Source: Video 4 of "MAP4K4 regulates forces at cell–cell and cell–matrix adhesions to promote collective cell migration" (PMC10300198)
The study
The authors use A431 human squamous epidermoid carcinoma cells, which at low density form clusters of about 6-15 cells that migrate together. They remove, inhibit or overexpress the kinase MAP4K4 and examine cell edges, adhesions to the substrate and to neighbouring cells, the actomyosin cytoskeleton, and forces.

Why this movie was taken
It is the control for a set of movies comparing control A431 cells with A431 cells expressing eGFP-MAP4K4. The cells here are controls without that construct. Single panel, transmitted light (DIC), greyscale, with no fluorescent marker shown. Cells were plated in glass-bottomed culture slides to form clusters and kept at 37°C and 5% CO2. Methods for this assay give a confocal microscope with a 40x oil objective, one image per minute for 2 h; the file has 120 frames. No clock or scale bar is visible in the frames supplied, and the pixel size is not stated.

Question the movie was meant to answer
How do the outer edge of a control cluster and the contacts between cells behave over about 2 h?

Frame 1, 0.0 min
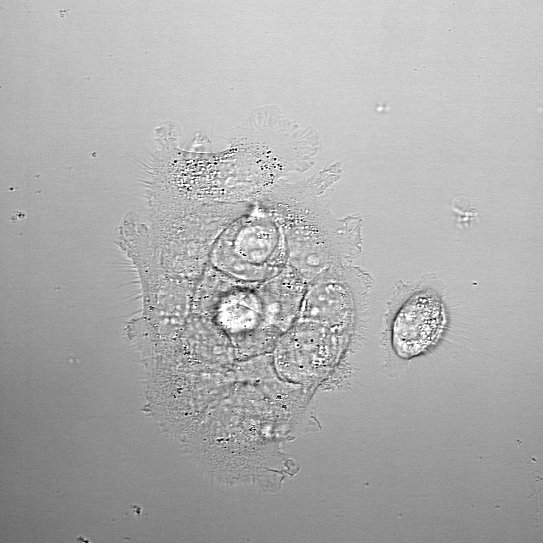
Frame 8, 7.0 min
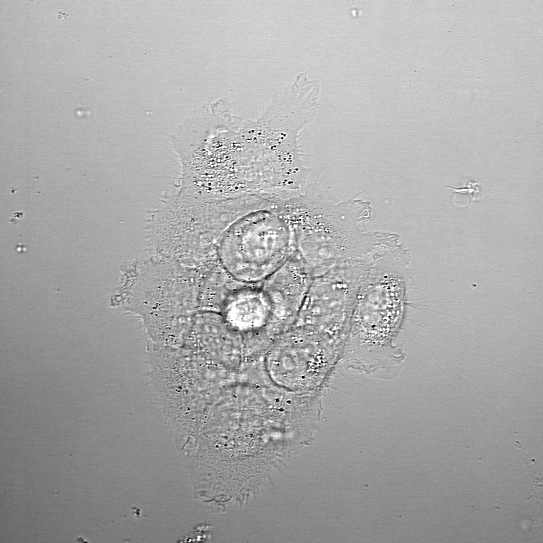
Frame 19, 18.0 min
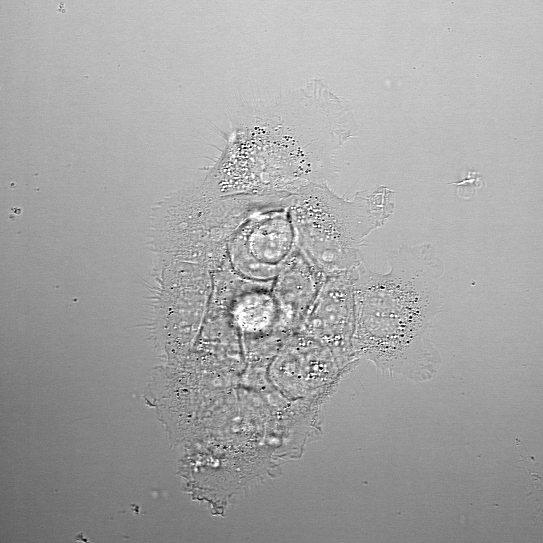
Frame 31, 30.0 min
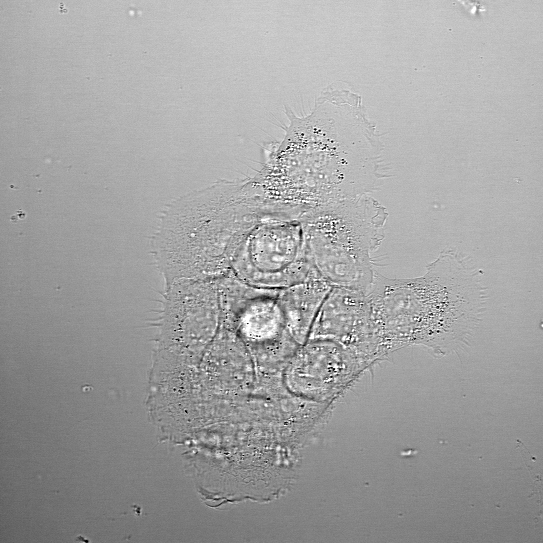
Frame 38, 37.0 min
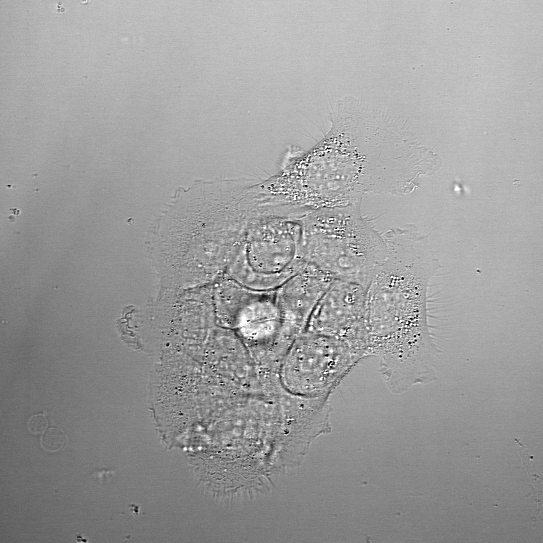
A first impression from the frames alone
Two nested cells unwrap and become neighbours. Seen: a closed inner contour lies inside an outer one at 0-27 min. From 37-44 min it opens toward the top cell, becomes a U with a nucleolus-like spot on each side at 51-64 min, and is one curved border between stacked neighbours by 74-91 min. Established: A431 cultures contain cell-in-cell pairs, and inner cells can escape (source cited in the notes). Inference: this may be a live release of an enclosed cell, without death of either partner. An alternative is a rounded cell lying over a crescent-shaped one and sliding off. Opening on the side facing the advancing top cell suggests traction from that cell could help unwrap the pair.

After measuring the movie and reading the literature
A cell nested in its neighbour opens out
In one small cluster of skin-cancer cells, a rounded cell that looks tucked inside a crescent-shaped neighbour opens out until the two sit side by side, both apparently intact, but one flat view cannot show whether it was ever truly inside.

One pair in one control movie (n = 1) behaves as the first reader described. Whether one cell was ever fully inside the other cannot be tested in a single-plane transmitted-light movie.

A rounded cell about 15 µm across lies within a larger outline, its crescent-shaped partner mainly below and to the left. The outline opens on the upper side, clearly by frames 31-42, becomes a U, and is an ordinary border between neighbours by about frames 75-96. Edge coverage falls from 0.72-0.88 to 0.31, with random places averaging 0.25 and a nearby round cell at 0.82-0.97. The top opens before the bottom at three thresholds and with shifted centres. Spots that look like nucleoli lie on either side of the border, so there are two cells. Neither visibly dies by frame 120.

Some measurements complicate this. Early coverage is incomplete on the left and right and close to the highest random score of 0.76. The fall in the inner cell's brightness and the separation of the spots are not steady. 

I favour partial cupping followed by flattening (about 60%) over escape from complete enclosure (about 27%). The wrap is lopsided and very thin at top and right, and no vacuole space is visible. Video 5 offers limited help. By eye, two neighbours there form a cup and are side by side again about 20-25 frames later. The same contour test never scored that cup as closed: 0.11-0.35, against a random 95th percentile of 0.40. So Video 5 matches only the U stage, its cells carry eGFP-MAP4K4, and a closed pair opening was seen in neither of the two other movies opened. I lowered my confidence accordingly.

Cause is untested. The top cell's granules moved sideways by about 107 px with little change in height, so no approach was seen, but its lower margin was not measured and sideways pull is not excluded.

The paper does not discuss nesting; Fig 6B shows this pair nested at 0 min and open at 40 min without comment. The nearest work, PMC5624876, already reports enclosed pairs in adherent A431 cells, partial craters, and 4 of 13 MCF7 inner cells leaving their hosts. What remains new is one A431 example at one-minute intervals. Z-stacks with mixed membrane labels at the nested stage would decide it.

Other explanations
1. Live exit of a fully enclosed (entotic) inner cell, about 27%. For: near-closed inner outline up to 0.88, rounded inner cell, flattened host nuclear region, both survive; A431 form cell-in-cell pairs and inner cells can exit. Against: no vacuole seen, thin lopsided wrap, incomplete early closure. Needs z-stacks with mixed membrane labels, which do not exist for this movie.
2. Vertical overlap with sliding, no cup, about 10%. For: junction-like lines cross the neighbouring bright round cell, suggesting overlap occurs in this cluster. Against: no comparable line seen through the inner cell; the crescent's tips withdraw along it. Also needs z-stacks.
3. Inner outline is a nucleus, or one binucleate cell, about 3%. For: a V5 oval with several nucleoli is probably a nucleus, so the error is possible. Against: the V4 outline holds dark cytoplasmic granules and its lower edge becomes the cell border.
Cause: pull by an advancing top cell is untested. Its granules moved sideways (median x 215 to 322 px, frames 1-43) while median height stayed at 167-176 px, which gives no sign of approach. The mask ends at y = 208, so its lower margin was not measured, and sideways pull is not excluded.

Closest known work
PMC5624876 (opened), the nearest: adherent A431 and MCF7 cultures hold 1.5-2% entotic cells with crescent host nuclei; 4 of 13 MCF7 inner cells exited; A431 time-lapse is said to agree, with fewer cells. It also shows partial stages (cavity, crater, flattened membrane protrusion). Same: cell line, nested look, survival of some inner cells. Differs: hourly images, enclosure shown by electron microscopy, exits counted in MCF7. Left as new here: one A431 pair followed at 1-min intervals in a cluster, enclosure unproven.
PMC9102690 (opened): review citing 12-18% release in MCF7/MCF10A, cells normal afterwards.
PMC7563411 (opened): review; inner cells can escape undamaged.
PMC5505699 (opened): mitotic entosis in adherent cells; most inner cells die; partial and complete structures shown.
PMC10907354 (abstract only): crescent nucleus and large vacuole as entosis hallmarks.

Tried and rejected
V5 as a precedent for closed nesting: measured and failed, closure 0.11-0.35 against a null 95th percentile of 0.40; kept only as a by-eye cup. V5 frames 1-10: set aside, that oval is probably a nucleus. V6: stacked bright cells could not be resolved. Inner ring as a nucleus: rejected. Drift, splicing and brightness decline as artefacts: checked. Top-cell approach: not seen in granule positions, lower margin not measured. First contour script failed on a library argument. Searches for transient cupping or overlap of epithelial neighbours found nothing specific.

